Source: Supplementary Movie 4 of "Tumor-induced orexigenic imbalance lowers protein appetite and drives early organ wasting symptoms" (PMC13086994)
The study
The authors use adult flies with gut tumors to ask how factors secreted by the tumor affect feeding and the brain neurons that make the hunger-related neuropeptide NPF. Two of the secreted factors they test are upd3 (an IL-6-like cytokine) and ImpL2 (an insulin antagonist).

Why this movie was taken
It is one of a set in which hemolymph (fly blood) from different donors is added to dissected brains. Here the donors are tumor-free males overexpressing upd3 in muscle for 4 days (mef2TS>upd3). The movie shows an NPF-P1 neuron (dorsal median) in a male brain expressing the calcium sensor GCaMP7b in NPF neurons (brighter when calcium rises). Intensity is shown in false colour; no colour key is given, but black/blue appears to be low and red/yellow high. Each frame is a maximum projection of 5 planes 2 µm apart, about 5 s per frame, 90 frames. Hemolymph was added after more than 10 frames; the exact frame is not marked. No scale bar or clock is visible.

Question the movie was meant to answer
Does the neuron's calcium signal change after hemolymph from upd3-overexpressing flies is added, and if so how and when?

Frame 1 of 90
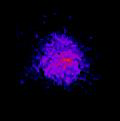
The cell filling the view is the soma of one NPF-P1 neuron, part of a dorsal median group that makes NPF, the fly relative of mammalian neuropeptide Y and in other work a signal that promotes feeding. When such a neuron fires, calcium enters through voltage-gated channels and can trigger peptide release; GCaMP7b binds that calcium and brightens, so somatic signal is an indirect readout of activity. Dissection has removed the brain from gut, fat body and circulation, although local synaptic partners may still act on the cell. Donor hemolymph will restore a blood-borne input, here from tumor-free flies whose muscle overproduces upd3. Known upd3 signalling runs through the receptor Domeless and JAK/STAT, largely by changing transcription, so a response within seconds or minutes would suggest a faster route, another hemolymph component, or an indirect effect through other cells.

Hemolymph has not yet been added, and the neuron appears to be at rest: GCaMP7b signal is low to moderate across the soma, with only one small brighter patch near its middle. That patch could be locally higher calcium, but also more sensor or cell depth in the projection, or noise. GCaMP7b is fairly bright at rest, so this signal alone does not show firing; one frame cannot say whether the baseline is steady.

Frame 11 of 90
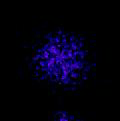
The neuron held a near-steady resting calcium level for about 50 s, with GCaMP7b signal easing by only about 10%, and then lost about 60% of its signal across the whole soma in one 5 s step, between frames 10 and 11. The slow easing before that is as likely bleaching or slight drift as a real fall in calcium. The brighter central region persisted with flickering detail, so it is probably not noise alone; more cytoplasm or sensor there could explain it without local calcium release.

A real fall could occur if the neuron were inhibited and calcium entry dropped while pumps cleared the remainder, and GCaMP7b can dim over seconds. However, a second labelled structure, perhaps a neighbouring NPF soma, appears at the field edge just as this one fades. That favours the brain shifting in depth, or a disturbed light path, probably as hemolymph was being added. This timing fits the protocol but is not marked, so the drop is not yet evidence that upd3 hemolymph silences the neuron.

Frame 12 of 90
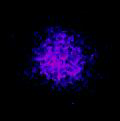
The NPF-P1 neuron's GCaMP7b signal returned across the whole soma within one 5 s frame, nearly to its frame 10 level, while the second labelled structure, perhaps a neighbouring NPF soma, disappeared from the field edge. This opposite, simultaneous change strengthens the view that the earlier fall came from the brain shifting in depth and then moving back, rather than from the neuron being silenced and released.

Calcium could rise this fast if voltage-gated channels opened, and a soma-wide increase would fit that. But depolarization alone would not explain why the other structure vanished, unless that cell happened to lose calcium at the same moment. The return is also incomplete: the centre of the soma is about 15 to 20% dimmer than before, its outer part is slightly brighter, and the brightest patch now lies on the other side of the centre. The imaged depth of the cell has therefore probably changed a little, so levels before and after this point are not strictly comparable.

If the disturbance marks hemolymph addition, the neuron is now probably exposed to upd3-rich hemolymph, but one recovered frame cannot separate a response from a changed focus. A calcium response would need to build or persist beyond this recovery.

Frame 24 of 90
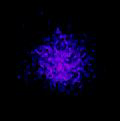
The NPF-P1 neuron dimmed slowly over the minute after the disturbance: GCaMP7b signal fell by about 20% across the soma between frames 12 and 24, to roughly 70% of its early level, well beyond the frame-to-frame flicker. No rise built at any point. Small bright spots appeared in the lower soma around frames 18 and 22 but did not last or spread. Calcium entering during sustained firing would be expected to raise signal across the whole soma, so these are more likely noise than activity.

The decline could be a real fall in resting calcium, from mild inhibition or reduced excitatory input as hemolymph arrived. But it runs at about the rate seen before frame 11, so bleaching or slow focus drift could explain much of it. In the paper's control movie, hemolymph from matched flies without upd3 overexpression (mef2TS>+) is followed by a larger dip over the same frames, so dimming here need not involve upd3.

If hemolymph went in near frame 11, upd3-rich hemolymph has caused no fast excitation so far. A slower effect remains possible, since factors may need time to penetrate the brain or act through other cells.

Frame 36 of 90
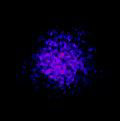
The NPF-P1 neuron's slow dimming stopped, and its calcium sat at a low, roughly flat level for another minute: from frame 25 to 34 GCaMP7b signal averaged about 70% of the level before the disturbance, with its lowest stretch around frames 30 to 34, and frame 36 is about what frame 24 was. Frame 35 was briefly brighter, but one frame cannot mark a change. A small bright spot at one side of the soma around frame 28 was gone within a frame or two without spreading, so it was probably noise, though a brief local calcium release cannot be excluded.

Bleaching alone would have been expected to keep lowering the signal, so the flattening suggests that the cell reached a new balance of calcium entry and removal, that focus stopped drifting, or that a slight gain in calcium offset the bleaching.

If hemolymph arrived near frame 11, the cell has now had about two minutes of exposure without visible excitation. That argues against a fast, strong excitatory action of upd3-rich hemolymph on this neuron. It would fit upd3 acting mainly through slower JAK/STAT-driven transcription, but also limited penetration into the brain, or changes too small for somatic GCaMP7b to show.

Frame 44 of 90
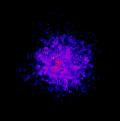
The NPF-P1 neuron's calcium is rising from its trough. GCaMP7b signal began to lift between about frames 35 and 39 and rose clearly from frame 40, and at frame 44 it is about 50% above frame 34, which only brings it back to its level at the start of the recording. The individual bright spots still shift between frames, but the broader elevation has lasted about 20 s, unlike the isolated flickers before. It covers the outer soma as well as the centre, as expected if calcium rises throughout the cell.

A gradual gain would fit slightly increased firing, with entry through voltage-gated channels outpacing calcium removal, or slow store release. So far it could also be simple recovery from whatever lowered the signal, and the soma has drifted sideways by a small fraction of its diameter, so a focus shift could contribute, although the second labelled structure has not reappeared.

If hemolymph arrived near frame 11, this begins roughly two to two and a half minutes later, perhaps reflecting slow penetration or relay through other cells. In the mef2TS>+ control movie the neuron also regains its starting level at about this time, so recovery on this schedule does not need extra upd3.

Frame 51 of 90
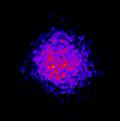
The NPF-P1 neuron's calcium is now rising in earnest and has passed its starting level: GCaMP7b signal climbed steadily across the soma by about 40% from frame 44 to 51, to roughly 1.5 times its early level, extending the increase that began around frames 35 to 40. The brightest spots still move between frames, but the higher level around them persists and now includes the upper soma, so this exceeds the earlier flicker.

A climb over nearly a minute is much slower than the sensor's response to a single burst of spikes. It probably reflects a gradual increase in firing, with calcium entry exceeding pump removal, although store release could contribute. Slow focus drift is now a weaker explanation, because the soma keeps roughly its size and position while both centre and margin brighten, and the second structure has not returned.

If hemolymph arrived near frame 11, a likely excitation follows after a delay of two to three minutes, which suggests slow penetration or relay through other cells. The cause need not be upd3: in the mef2TS>+ control movie the neuron is also climbing above its starting level over these frames, so a component that both hemolymphs share, or a delayed reaction to the addition itself, could drive the rise.

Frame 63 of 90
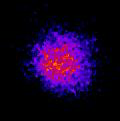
The NPF-P1 neuron's calcium kept climbing for about another 40 s and may now be levelling off. GCaMP7b signal rose through about frame 60, to roughly 1.9 times its early level, with the high-signal region spreading across most of the central soma, then changed little through frame 63. The bright spots still shift as before, but the level around them holds. The soma keeps its approximate size and place, which makes focus drift a weaker explanation, though not an excluded one.

A slow climb towards a plateau, with no sharp peaks or return to baseline, would fit sustained depolarization or tonic firing, in which calcium entry comes to balance removal by membrane and ER pumps. Frames 5 s apart would blur individual spikes, and store release could still contribute. If this level lasts, it could favour NPF release, which somatic calcium does not show directly. The movie shows rising calcium; excitation is the likely cause.

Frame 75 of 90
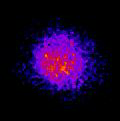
The NPF-P1 neuron has held its calcium at the raised level for another minute. GCaMP7b signal across the soma stays about 1.8 times its early level, the same at frame 75 as at frame 63, while the brightest spots keep shifting without spreading. This supports the plateau suspected earlier.

A lasting plateau means calcium supply and removal are balanced at a new set point, as expected if steady depolarization or tonic firing keeps voltage-gated channels supplying calcium. A single release from internal stores would usually decay as pumps cleared it, so store release would need continuing entry to sustain this level. The absence of a clear decline also shows no strong adaptation so far. A dying cell losing its pumps could also accumulate calcium, but would more likely keep climbing.

The neuron in the mef2TS>+ control movie is on a similar raised plateau over these frames, so the sustained input is more economically explained by ions, sugars or other components that both hemolymphs share, or by the addition itself, than by extra upd3. It could act directly or through other cells.

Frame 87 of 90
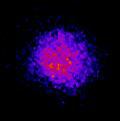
The NPF-P1 neuron still holds calcium well above its early resting level, but the plateau has begun to ease. GCaMP7b signal slipped from frame 76 onward and at frames 85 to 87 is about 11% below frame 75, near 1.6 times the early level. The change is gradual and soma-wide, and it exceeds the flicker.

It could reflect weaker excitatory drive, channel inactivation, or pumps and calcium-activated potassium channels catching up with entry. Bleaching or slight defocus could produce a slope this shallow too, since the signal fell slightly faster before any disturbance. If real, an easing signal would argue further against runaway calcium overload in a dying cell.

Overall, the neuron shows a dip, then a delayed, slow rise and a raised level lasting over two minutes, with no sharp transient. That fits prolonged excitation after hemolymph exposure. The mef2TS>+ control movie shows the same sequence, so nothing here singles out upd3.

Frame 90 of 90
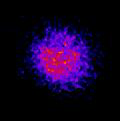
The NPF-P1 neuron ends the recording with its calcium still raised but slowly easing: GCaMP7b signal over frames 88 to 90 is close to 1.6 times its early level, about 15% below the peak near frame 60. Frame 89 was lower and frame 90 regained the frame 87 level, so these last frames neither reverse nor hasten the decline. Falling excitatory drive or pumps gaining on entry could explain it, but so could bleaching.

The raised level has now lasted about two and a half minutes, so whatever sustains calcium entry, probably steady depolarization or tonic firing, was still acting when imaging stopped. How long it would last, and whether the cell would recover after washout, is unknown.

For the question asked, calcium dipped, then rose slowly and late, starting between about frames 35 and 40 and passing its starting level near frame 44. If hemolymph arrived near frame 11, that delay is long enough for penetration, relay through other cells or slow intracellular signalling. A neuron given mef2TS>+ control hemolymph follows much the same course, so the rise is not evidence of an upd3 effect; rather, extra upd3 in the hemolymph did not prevent it.

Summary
NPF-P1 neurons make the hunger-related peptide NPF; in other work hunger and thirst raise activity in P1 neurons (PMC8139827). When they depolarize, calcium enters through voltage-gated channels and can trigger peptide release. GCaMP7b reports calcium in the soma, not firing or release directly. Here the dissected brain regains a blood-borne input, hemolymph from flies overexpressing upd3 in muscle.

The neuron rested near a steady level for about 50 s, easing by about 10%. At frame 11 (50 s) the signal dropped by about 60% and returned by frame 12 while a second labelled structure briefly appeared, so the brain probably shifted, perhaps as hemolymph was added. The brightest part of the soma sat elsewhere afterwards, so focus did not return exactly. Signal then declined to about 70% of its early level by frames 25 to 34. It began rising between frames 35 and 40 (about 3 min), regained its starting level near frame 44, and peaked at about 1.9 times that level near frame 60 (about 5 min). It held until about frame 75, then eased by about 10 to 15% by frame 90 (about 7.5 min). This pattern suggests sustained depolarization or tonic firing, with calcium entry roughly balanced by pumps. Ratios are in displayed intensity, so they are approximate.

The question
Yes, the signal changes: a dip, then a slow, late rise without a sharp peak. Frame 24 shows the dip, frame 44 the return to the starting level, and frames 63 and 75 the plateau. If hemolymph arrived near frame 11, the rise began roughly two to two and a half minutes later.

The movie alone cannot say why. In the matched control, hemolymph from mef2TS>+ flies, the neuron also dips to about 0.6 of its starting level, regains it near frame 44 and plateaus at about 1.5 times. So the rise does not need extra upd3; it looks like a control-type response that upd3 did not block. The higher peak here could be cell-to-cell variation, with one neuron per condition.

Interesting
The companion movies differ in whether the late rise goes above the starting level. Both control hemolymphs and upd3 hemolymph are followed by such a rise; with ImpL2 hemolymph the neuron only nearly regains its starting level, and with ImpL2 plus upd3 or gut-tumor (Ykiact) hemolymph it stays at or below about 60% by the end. Each is one cell, so this is a hint that ImpL2, rather than upd3 alone, weakens the response. Repeats with more cells, and ImpL2 removed from the tumor, would test it.

The rise was delayed. This could reflect slow penetration, relay through other cells, slow intracellular signalling or a delayed reaction to the addition itself. I am fairly sure of the late rise and unsure of its cause. Adding a tracer dye would time arrival, blocking spikes with tetrodotoxin would test synaptic relay, and buffer-only addition would show whether hemolymph is needed at all.

The dip is real as a signal, since all six movies dim after about frame 11, but its meaning is unclear. Inhibition before excitation is possible; bleaching, dilution or refocusing could also contribute, because the signal was already falling slightly beforehand. A calcium-insensitive reference fluorophore would separate these.

The plateau faded only slowly. Continuing calcium entry probably sustains it, rather than a single store release, with moderate confidence. Voltage recording, calcium-channel block and washout would test whether firing maintains it and whether it reverses; an NPF-release sensor would show whether peptide is secreted.

